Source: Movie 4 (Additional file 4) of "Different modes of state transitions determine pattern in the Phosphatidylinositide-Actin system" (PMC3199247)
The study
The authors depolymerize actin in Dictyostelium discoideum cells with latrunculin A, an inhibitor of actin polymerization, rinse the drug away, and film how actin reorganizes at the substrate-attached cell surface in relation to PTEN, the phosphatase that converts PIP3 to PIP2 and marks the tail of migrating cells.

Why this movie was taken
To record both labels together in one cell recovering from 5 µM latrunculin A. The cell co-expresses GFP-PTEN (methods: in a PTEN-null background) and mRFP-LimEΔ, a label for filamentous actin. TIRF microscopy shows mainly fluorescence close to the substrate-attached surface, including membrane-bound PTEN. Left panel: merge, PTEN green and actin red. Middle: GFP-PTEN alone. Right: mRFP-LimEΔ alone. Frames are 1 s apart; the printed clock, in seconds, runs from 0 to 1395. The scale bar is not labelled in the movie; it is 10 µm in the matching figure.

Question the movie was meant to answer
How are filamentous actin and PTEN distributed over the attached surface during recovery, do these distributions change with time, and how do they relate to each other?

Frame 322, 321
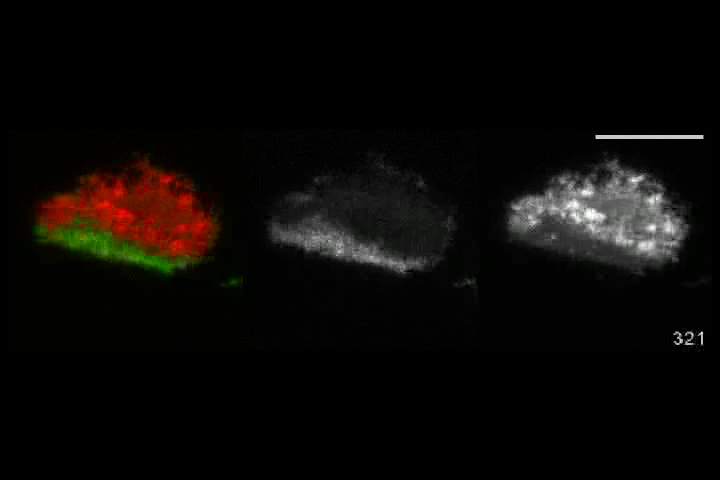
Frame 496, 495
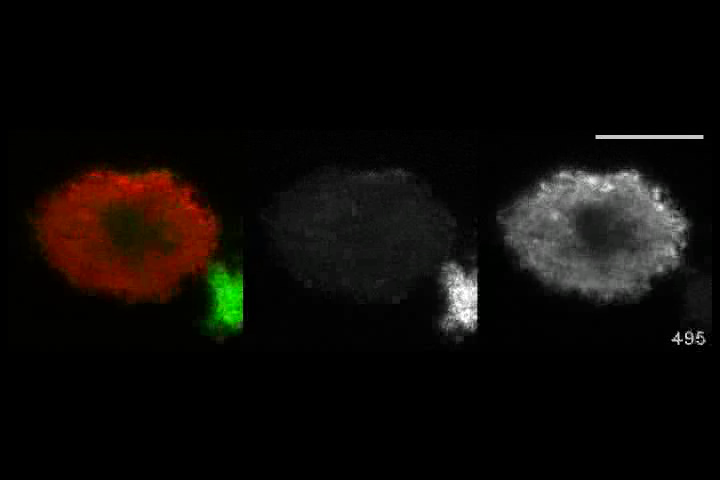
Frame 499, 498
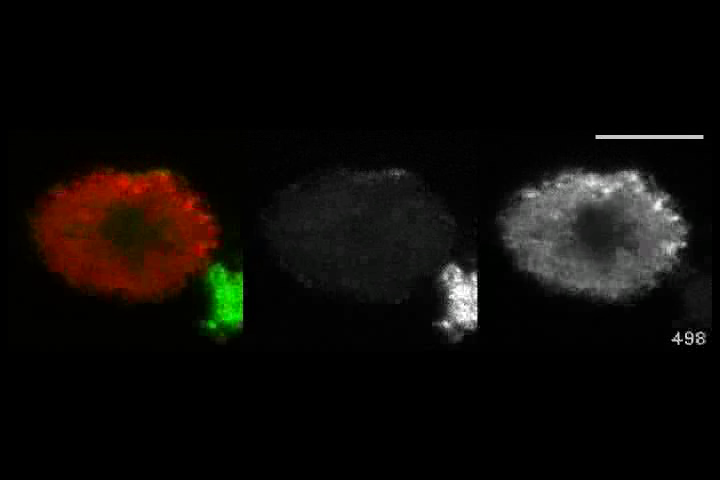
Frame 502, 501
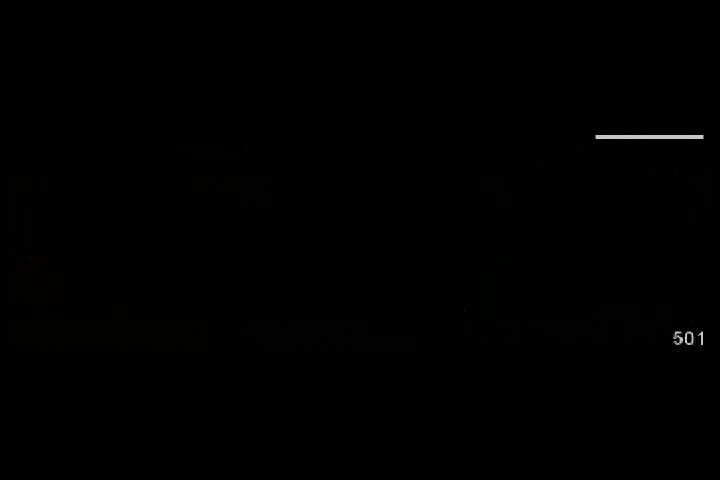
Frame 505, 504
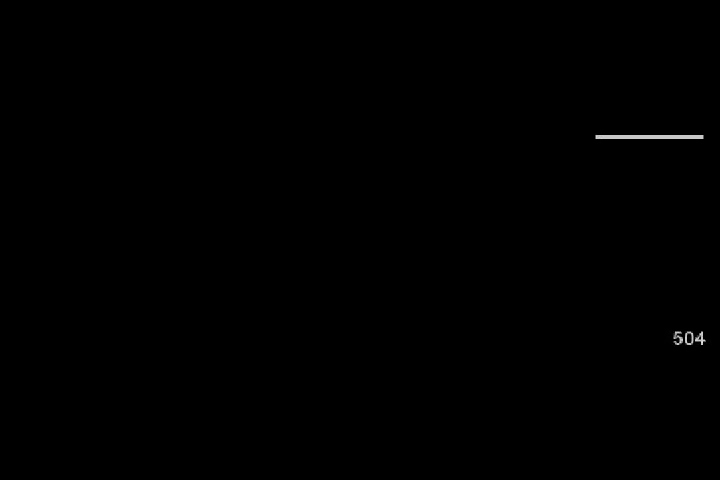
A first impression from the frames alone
The actin-poor centre refills with filamentous actin as PTEN returns at the distant border. Seen: the ring's centre holds its low LimEΔ for minutes in the PTEN-poor state, then brightens at or soon after PTEN returns to one flank (240 to 279-318; far part of the centre 567 to 606; 837-864; 1086-1116; partly 1275-1329). Between 240 and 279 the outline has shrunk little, so contraction alone does not obviously explain it. The two events are micrometres apart and of opposite sign: actin is lost at the PTEN flank and gained in the centre. Inference: a cell-wide coupling, such as actin or Arp2/3 components freed from the dissolving arm, or a global PIP3/Ras change that ends the inner state and opens the edge to PTEN together. It may also explain why PTEN rarely takes the centre. The background does not predict it.

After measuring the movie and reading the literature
Actin refills ring's centre as PTEN returns
In one recovering amoeba, the actin-poor centre of the attached surface refilled with actin on the side away from the enzyme PTEN within about 50 seconds of PTEN re-entering from one edge, fully in two of four returns, partly and briefly in a third and not clearly in the fourth; the cause was not tested.

The cause is untested: no lipid, Ras, Arp2/3 or free actin was imaged here, and there are only two gap-free returns in one cell.

What is seen. The attached surface alternates between an actin ring with a dark centre and a lopsided state with PTEN on one flank. Four PTEN returns begin from a hole. In two of the four, the gap-free ones, the far half of the hole rose from about half of ring brightness to ring brightness within some 50 s (ratios). Return 4 reached 0.71 and fell back to 0.51; return 2 reached only 0.60 by 600 s while PTEN took most of the hole. Both are crossed by black gaps, and total LimE jumps over the first. The fifth proposed example had no hole.

In the two full cases the footprint lost 7-8 % while the hole nearly vanished, and GFP in the far half was steady. Moving the hole by up to about 2.5 um did not recover a dark patch. Shrinkage and sliding of the ring therefore contribute, clearly so in return 1, but do not account for everything.

The link is looser and shorter-ranged than claimed. Most filled pixels were under 2 um from PTEN. The main rise follows PTEN onset, but smaller rises coincide with it. The hole also narrows slowly before PTEN arrives.

The comparison with a PTEN-null cell cuts both ways. Its ring opened twice and in neither case did the centre refill in place; later increases came as the footprint shrank. Ring opening alone was thus insufficient in that cell. But its flank actin was also lost with a modest drop in total LimE at the second opening, which speaks against freed components being enough. The far ring in returns 1 and 3 did not brighten either. One mutant cell with another label cannot establish a PTEN requirement. None of the other opened movies contains a hole together with PTEN.

The source paper reports the toroid, the horseshoe and their coupling to PTEN; Fig 4 shows dark and filled centres without naming a refill. The nearest opened paper, the model PMC3669376, explains central decay by scarcity of Arp2/3 or G-actin and makes imposed PTEN cause retreat and new fronts. What remains new is a timed description of centre refilling in 2 of 4 returns of one cell. I read it as a modest new case of PTEN-coupled wave reversal; the first reader's mechanism cannot be decided from these data.

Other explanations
1. Shrinkage or inward shift of the ring. For: in return 1 part of the flank band moves into the hole's position and the PTEN-side edge moves in by 1-3 um in both returns. Against: closure with only 7-8 % footprint loss; the darkest PTEN-free placement of the hole within about 2.5 um still rises 43 -> 78 (282 s) and 54 -> 111 (855 s); fill time depends little on distance from the rim (medians 264-273 and 843-844 s). It contributes; about 20 % as the whole explanation.
2. One cell-wide PIP3/Ras change that opens the edge and restores the centre. For: part of the rise is simultaneous with PTEN onset. Against: most pixels fill under 2 um from PTEN, so no long-range signal is needed. Untested; about 15 %.
3. Independent recovery of an exhausted centre. For: hole area drifts down before PTEN (29 -> 24 and 30 -> 21 um2). Against: core LimE flat until PTEN onset in return 1; no refill in place in the PTEN-null openings. About 15 %.
4. Redistribution of free LimE probe: predicts a proportionally brighter ring. Not seen in returns 1 and 3, but the far ring did rise across the gaps in returns 2 and 4 (94 -> 126, 109 -> 133), where illumination change is also possible. About 5 % for returns 1 and 3.
5. Height or focus: far-half GFP unchanged while LimE doubled. Below 5 %.
Percentages for 1-5 overlap with the main reading where processes act together.

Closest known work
Nearest, opened in passages: PMC3669376, continuum model of actin waves. Same: attributes decay behind the front to local scarcity of Arp2/3 and G-actin; imposed PTEN activity makes fronts retreat and creates new fronts beside the PTEN area; its Fig 17 compares with this paper's PTEN ingression. Differs: no refill of a dark centre in the passages read. Left as new: only the timed measurement of that refill, 2 of 4 returns in one cell, and its contrast with one PTEN-null cell.
PMC3199247 (source, opened): toroid and PTEN-coupled horseshoe; refill visible in Fig 4 but not described.
PMC2851664 (opened, a check, passages): waves can change direction and separate PIP3 areas; no refill linked to PTEN in those passages.
PMC2907310 and PMC6203803: abstracts only, not opened; two cortical states, and mutual inhibition of PIP3 and PTEN.
Seven searches showed no paper naming the event; they cover titles and abstracts of open papers only.

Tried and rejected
Focus or lift-off: not supported (far-half GFP steady). Saturation: at most 1.1 % of pixels. Pure footprint loss or rigid shift: insufficient, within the tested range of about 2.5 um. Concentric closing: weak, r = 0.23 and 0.21 with rim distance. One common sweep direction: not found; return 1 mainly sideways (r = -0.62), return 3 away from PTEN (r = 0.74). Claims dropped: refill at every return (2 of 4 full, 1 partial, 1 unclear); fifth example (no hole); 'several micrometres' at filling; 'PTEN rarely takes the centre' (it took 12-71 % first); a clear order of PTEN before actin (partly simultaneous). Not run: many cells, onset cross-correlation, lipid or Ras sensors. Thresholds were mine and no confidence intervals can be given.

